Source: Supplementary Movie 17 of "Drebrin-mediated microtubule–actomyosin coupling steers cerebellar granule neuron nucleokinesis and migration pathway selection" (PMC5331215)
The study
The authors use cerebellar granule neurons purified from postnatal day 7 mice to study how microtubules and actomyosin work together as neurons migrate. They focus on drebrin, a protein that links actin filaments to microtubules, and on Siah2, an E3 ubiquitin ligase.

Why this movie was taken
It is the Siah2 overexpression condition, in a set with a LacZ control and a Siah2 plus mutated drebrin condition. Neurons were nucleofected with mouse Siah2 and two markers, then filmed live in culture by spinning disk confocal microscopy. Red is H2B-mCherry (nucleus). Green is Centrin2-Venus, which labels the centrosome and also the cytoplasm. Single panel. The printed clock (h:min:s) runs from 00:00:00 to 01:29:58 over 46 frames, so about 2 min apart. The printed scale bar is 10 µm.

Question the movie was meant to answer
How do the nucleus and the centrosome move over time in granule neurons overexpressing Siah2, and what direction, if any, does the movement take?

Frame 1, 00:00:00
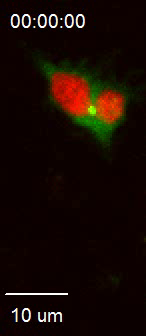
Cerebellar granule neurons normally migrate in a two-stroke cycle. The centrosome advances into the base of the leading process, and the nucleus then follows, moved by forces from microtubules with dynein and from actomyosin ahead of the soma (PMC4289176). Drebrin, binding actin filaments and microtubule tips, is a candidate for coupling these two systems. Siah2 targets proteins for degradation; in earlier work it removed the polarity protein Pard3, held granule neuron progenitors in their germinal zone and left them without a polarized leading process (PMC5646344). Excess Siah2 might likewise deplete drebrin and uncouple the centrosome from actomyosin; the movie tests whether movement stays directed.

At the start, two H2B-mCherry bodies lie almost touching, about 8 and 5 µm long, with one clear Centrin2-Venus centrosome in the cleft between them and shared cytoplasm. Together they cover about 50 µm², close to a single granule neuron nucleus in the companion movies, and touching neurons in the LacZ control each show their own centrosome. One cell is therefore likely, with either one deeply lobed nucleus or two small nuclei, though two neighbours are not excluded. Cytoplasmic Venus tapers into a short process beside the smaller body and another beyond the larger one, so neither is yet identifiable as leading. A single frame cannot show whether this is a pause, a stall or the start of a stroke.

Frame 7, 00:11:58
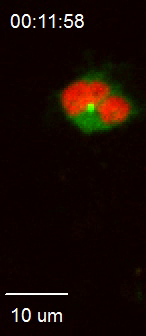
The cell is remodelling in place rather than completing a migratory stroke. The centrosome shifts by about 2.6 µm near 6 min and returns, ending within 0.5 µm of its starting point; the nuclei make most of that excursion with it, so the centrosome moves less than about 1 µm relative to them. The original processes withdraw within about 4 min; a new one grows on the side away from the cytoplasmic pool, with a fainter one to the side, peaks near 6 min and has largely gone by 10 min, leaving a rounder cell body. No extension lasts as a leading process, and the centrosome does not enter one.

The larger nucleus swings its long axis round, then shortens and becomes notched where it faces the centrosome. Cytoskeletal forces are therefore probably still acting on it, perhaps perinuclear microtubules with dynein, or cortical actomyosin contraction, but without directed transport. Poor coupling after drebrin loss would fit, though drebrin is not imaged and an ordinary pause remains possible. Both nuclei stay grouped around one visible centrosome, as expected if they are parts of one cell.

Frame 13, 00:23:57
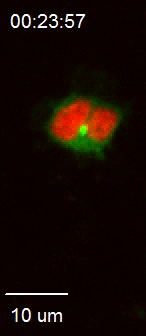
The two nuclei and their centrosome are carried along as one unit, with no clear centrosome-first stroke. The centrosome shifts about 1.8 µm toward the cytoplasmic pool in the first 2 min, slows, backs up about 1 µm by 20 min, then shifts about 2.7 µm the same way by 24 min. The nuclei move with it step by step, and both end about 3.7 µm from where they were at 12 min. Three faint background objects also shift 2.4–3.3 µm in that direction over the same 12 min, so stage drift may account for much of the net advance. They do not share the backward slip or the final lurch, which are more likely the cell's own.

The larger nucleus loses its notch and becomes a smoother oval, and by the end both nuclei flank the centrosome more deeply. Perinuclear forces are therefore probably still pulling or squeezing them around it. The pool briefly tapers near 22 min, then flattens, leaving a small spike, while faint protrusions keep changing on the opposite side; no leading process is established. This fits poor polarity after Siah2 excess, and the single shared centrosome continues to favour one cell.

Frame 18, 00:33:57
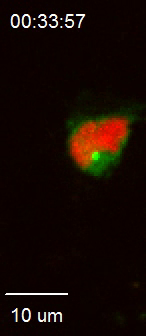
The cell now comes closest to an ordered stroke, travelling toward its cytoplasmic pool. The centrosome first moves about 1.4–1.7 µm sideways and back, and meanwhile edges ahead: by 28–30 min it has cleared the nuclear cleft, and its lead over the centre of the nuclei has grown from about 1.2 to 2.6 µm. The nuclei then advance about 3.3 µm between 28 and 34 min, ending with a 2 min step of about 2 µm, and the centrosome moves on at the same pace, so it stays in front. Net displacement is about 4.6 µm for the centrosome and 3.6 µm for the nuclei. The lead is small, is taken inside the soma and coincides with a change in nuclear shape, so it is at most a weak two-stroke. Faint background objects show no consistent shift with the cell, so drift is an unlikely cause.

The nuclear pair also turns. The larger nucleus bends around the centrosome from about 30 min, and the boundary between the nuclei blurs as they press together or overlap in projection. Perinuclear microtubules or cortical contraction are probably deforming them. The pool bulges at 26 min, then flattens, while a faint fan spreads on the opposite side near 28 min and fades, leaving a thin extension beside the smaller nucleus. Cell polarity therefore still looks unsettled.

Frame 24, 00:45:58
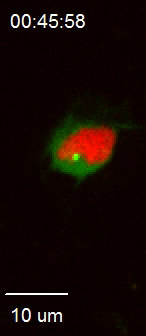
The cell has changed course. Its advance toward the cytoplasmic pool nearly stops, and it slips sideways, the centrosome by about 3 µm and the nuclei by about 1.5–2 µm. Background objects disagree with one another over these minutes, so they do not settle how much of the slip is drift. The centrosome jitters by 1–1.5 µm together with the nuclei until 40 min, then moves mainly one way; near 44 min it edges out of the nuclear cleft into the pool, but it is back in a notch by 46 min. That brief lead draws no nuclear stroke before it is lost.

Between 36 and 38 min the nuclear mass pushes a lobe past the centrosome toward a short cytoplasmic taper. The lobe narrows to a nub by 42–44 min and has gone by 46 min, leaving a compact, notched mass. Nuclear forces thus probably remain active but lack a stable direction, as expected if Siah2 weakens microtubule–actin coupling. Venus-filled cytoplasm spreads along the side facing the slip, and a thin process remains opposite. The nuclear boundary is now lost and the H2B outline shrinks from about 47 to 38 µm², so the lobes are probably stacking on each other in projection rather than merging.

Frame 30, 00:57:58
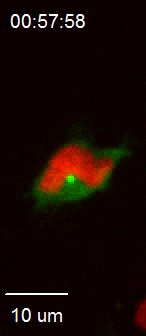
The cell resumes moving toward its cytoplasmic pool, but in lurches and still without an ordered two-stroke cycle. The centrosome edges out of the nuclear notch at 48–50 min, standing nearly 1 µm clear of the nucleus; instead of a nuclear stroke toward it, the whole complex slides back 2–2.5 µm by 52 min. It then jumps forward about 3 µm, pauses, and steps again. Net displacement is about 4.5 µm for the nuclear mass and 3.5 µm for the centrosome, so the nucleus has caught up. Faint debris close to the cell stays within about 1 µm along the line of travel until 56 min, so the backward slide and forward jump are the cell's own, although some sideways jitter is shared.

The H2B outline is smallest at 54 min; the nuclear mass then stretches and folds into an arch, its arms passing the centrosome. One arm faces a thin process that grew around 50 min and shortened, the other a newly thickened process opposite. Competing pulls, perhaps from poorly coordinated actomyosin and perinuclear microtubules, would explain this. The unbroken H2B signal around one centrosome still favours a single cell, with one lobed nucleus or two overlapping.

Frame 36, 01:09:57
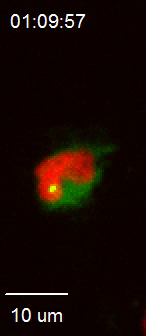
The neuron loses its forward momentum and returns to reshaping itself almost in place. The nucleus and centrosome shift together until 62 min, by about 3 and 2.5 µm, then both reverse. The arms of the nuclear mass draw in, shortening it from about 11.5 to 8 µm by 64 min as the processes shrink into a rounder soma with only short spikes. Cortical contraction or loss of adhesion could explain this recoil. Debris near the cell ends within about 1 µm of where it began, so drift does not explain the pattern.

The centrosome then wanders 1.5–2 µm per step, emerges into the cytoplasmic pool at 68 min, and within 2 min moves about 4 µm sideways, some 3.4 µm of it relative to the nucleus, to lie over or under one nuclear arm. The nucleus does not follow its brief lead. This is the largest separate movement of the centrosome so far; unbalanced microtubule pulling could cause it, consistent with lost actin coupling, but so could rotation of the cell seen in projection, and drebrin is not seen. A thin process persists or regrows opposite without drawing the centrosome in. A dimmer lobe is distinguishable again near 66–68 min, so two overlapping nuclei, or two lobes of one, remain possible.

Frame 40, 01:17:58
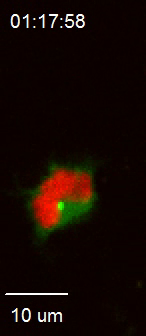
The cell moves again toward its cytoplasmic pool, with the nucleus and centrosome travelling as a unit. The centrosome first recoils about 3 µm from over the nuclear arm into the notch within 2 min, then stays there while both advance in small steps. Net shifts are about 3 µm for the centrosome and 3.5 µm for the nuclear mass; debris beside the cell stays within about 1 µm, so drift is unlikely. The quick return suggests that the centrosome is still tethered to the nucleus, probably by perinuclear microtubules, or that the sideways jump was partly cell rotation.

A fan of Venus-filled protrusions at the rear peaks near 72 min and fades. A short process then grows beyond the longer nuclear arm at 76 min; by 78 min its bright base is stubbier but a fainter tip reaches farther, so it has not withdrawn, and the centrosome does not enter it. Polarity thus remains unstable, consistent with poor actomyosin–microtubule coupling. The dimmer lobe persists beside the brighter mass, and the H2B outline is back near 50 µm², as it was at the start, which fits two lobes or nuclei sliding apart after overlapping.

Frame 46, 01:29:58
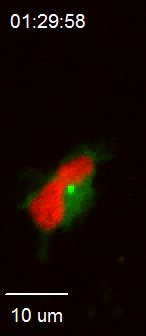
The movie ends with the neuron stretching along a new axis while its advance stops. The nuclear mass moves on about 1.5 µm by 80 min, then gives it back by 84 min, and its arch opens into a dumbbell, end-to-end length rising from about 10.5 to 13 µm. The centrosome shifts back and forth beside the brighter lobe until 84 min, then moves about 4 µm in three steady steps toward the dimmer lobe, stopping at the waist. That is backward along the cell's earlier course: the centrosome ends slightly behind the nuclear centre instead of ahead of it. The dimmer lobe extends and narrows over the same minutes, so the centrosome also stays behind that lobe's tip rather than leading it. Debris beside the cell moves less than 2 µm, and the other way, so drift does not explain this reversal.

A faint Venus-filled fan spreads beyond the brighter lobe near 82–84 min and narrows to a thin process by 88–90 min, while another protrusion extends from the opposite end, so opposing cortical or microtubule pulls are probably stretching the nucleus. The waist could be one deformed nucleus or two overlapping ones.

Over 90 min, the cell repeatedly changes shape and lurches without a sustained centrosome-led cycle. Its nuclear mass ends about 15 µm from its start after a path of about 55 µm, whereas the companion LacZ neuron, with a long leading process, covers about 41 µm of a 66 µm path. This fits Siah2 uncoupling microtubules from actomyosin, but drebrin is not imaged, and one cell per condition cannot assign the cause.

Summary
Granule neurons usually migrate by moving the centrosome into a leading process, after which microtubule and actomyosin forces bring the nucleus forward. In this Siah2-overexpressing cell, those steps are not cleanly separated. Two H2B-mCherry bodies flank one visible centrosome at 0 min and mostly reshape in place until 12 min. They then move with it toward the cytoplasmic pool until 34 min, including a small centrosome lead near 28 min that the nuclei follow. From 34 to 46 min the complex slips sideways as the nuclear boundary disappears. Lurching advance follows to 58 min, recoil and rounding to 70 min, renewed advance to 78 min, then elongation into a dumbbell by 90 min, with the centrosome moving backward to its waist. Processes repeatedly grow and withdraw, and brief centrosome leads near 44, 48–50 and 68 min draw no clear nuclear stroke. The net shift is roughly 13 µm for the centrosome and 15 µm for the nuclear mass, out of paths of about 67 and 55 µm. Faulty microtubule–actomyosin coupling is plausible, but neither it nor drebrin is imaged.

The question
The movie answers this partly. Nucleus and centrosome move together in irregular steps, with pauses, reversals and sideways slips. Direction is poorly held rather than absent: frames at 0, 24, 46, 70 and 90 min place the nuclear mass progressively farther along one general course, initially toward the cytoplasmic pool, but net displacement is only about 28% of the path for the nucleus and 19% for the centrosome. The LacZ neuron keeps a long leading process and covers about 41 µm of a 66 µm nuclear path (about 60%), while the drebrin-silenced neuron, also without a lasting leading process, covers about 10 of 52 µm. The Siah2 cell thus lies closer to the drebrin-silenced one, in keeping with reports that drebrin silencing randomizes centrosome and nucleus movements (PMC5646344). Background debris drifts with the cell at 12–24 min, so part of that advance may not be its own; debris near the cell is steady along the line of travel at 46–56 and 70–78 min, when the cell's movements are real. One cell per movie cannot show what Siah2 causes, and Siah2 also removes Pard3 (PMC5646344), so drebrin need not be the only route.

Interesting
First, two distinct H2B bodies at 0 min appear as one mass by 46 min, around one visible centrosome. Their outline shrinks from about 50 to 38 µm² and returns to about 50, as expected if they overlap and slide apart again. The total matches a single nucleus in the companion movies, so one deeply lobed nucleus is as likely as two small ones; two neighbouring neurons are less likely. Membrane and lamin labels with z-stacks would distinguish these.

Second, the nuclear mass is arched at 70 min and a dumbbell at 90 min. The shape change is clear; a soft nucleus under opposing pulls is a moderately confident guess, because overlap could mimic it. Bent nuclei in the LacZ movie and a dumbbell in the Siah2 plus mutant drebrin movie show that such shapes also accompany directed migration, so deformation alone is not a Siah2 effect. Acutely inhibiting myosin II or dynein, with 3D imaging, would test its cause.

Third, the cytoplasmic pool and centrosome face the direction of travel early, but at 90 min the pool lies to one side and the centrosome slightly behind the nuclear centre, so cell polarity may rotate separately from displacement. The shift is visible, its meaning uncertain. Tracking the centrosome, F-actin and microtubules against fixed fiducials in many control, Siah2 and mutant-drebrin cells would show whether this is general.

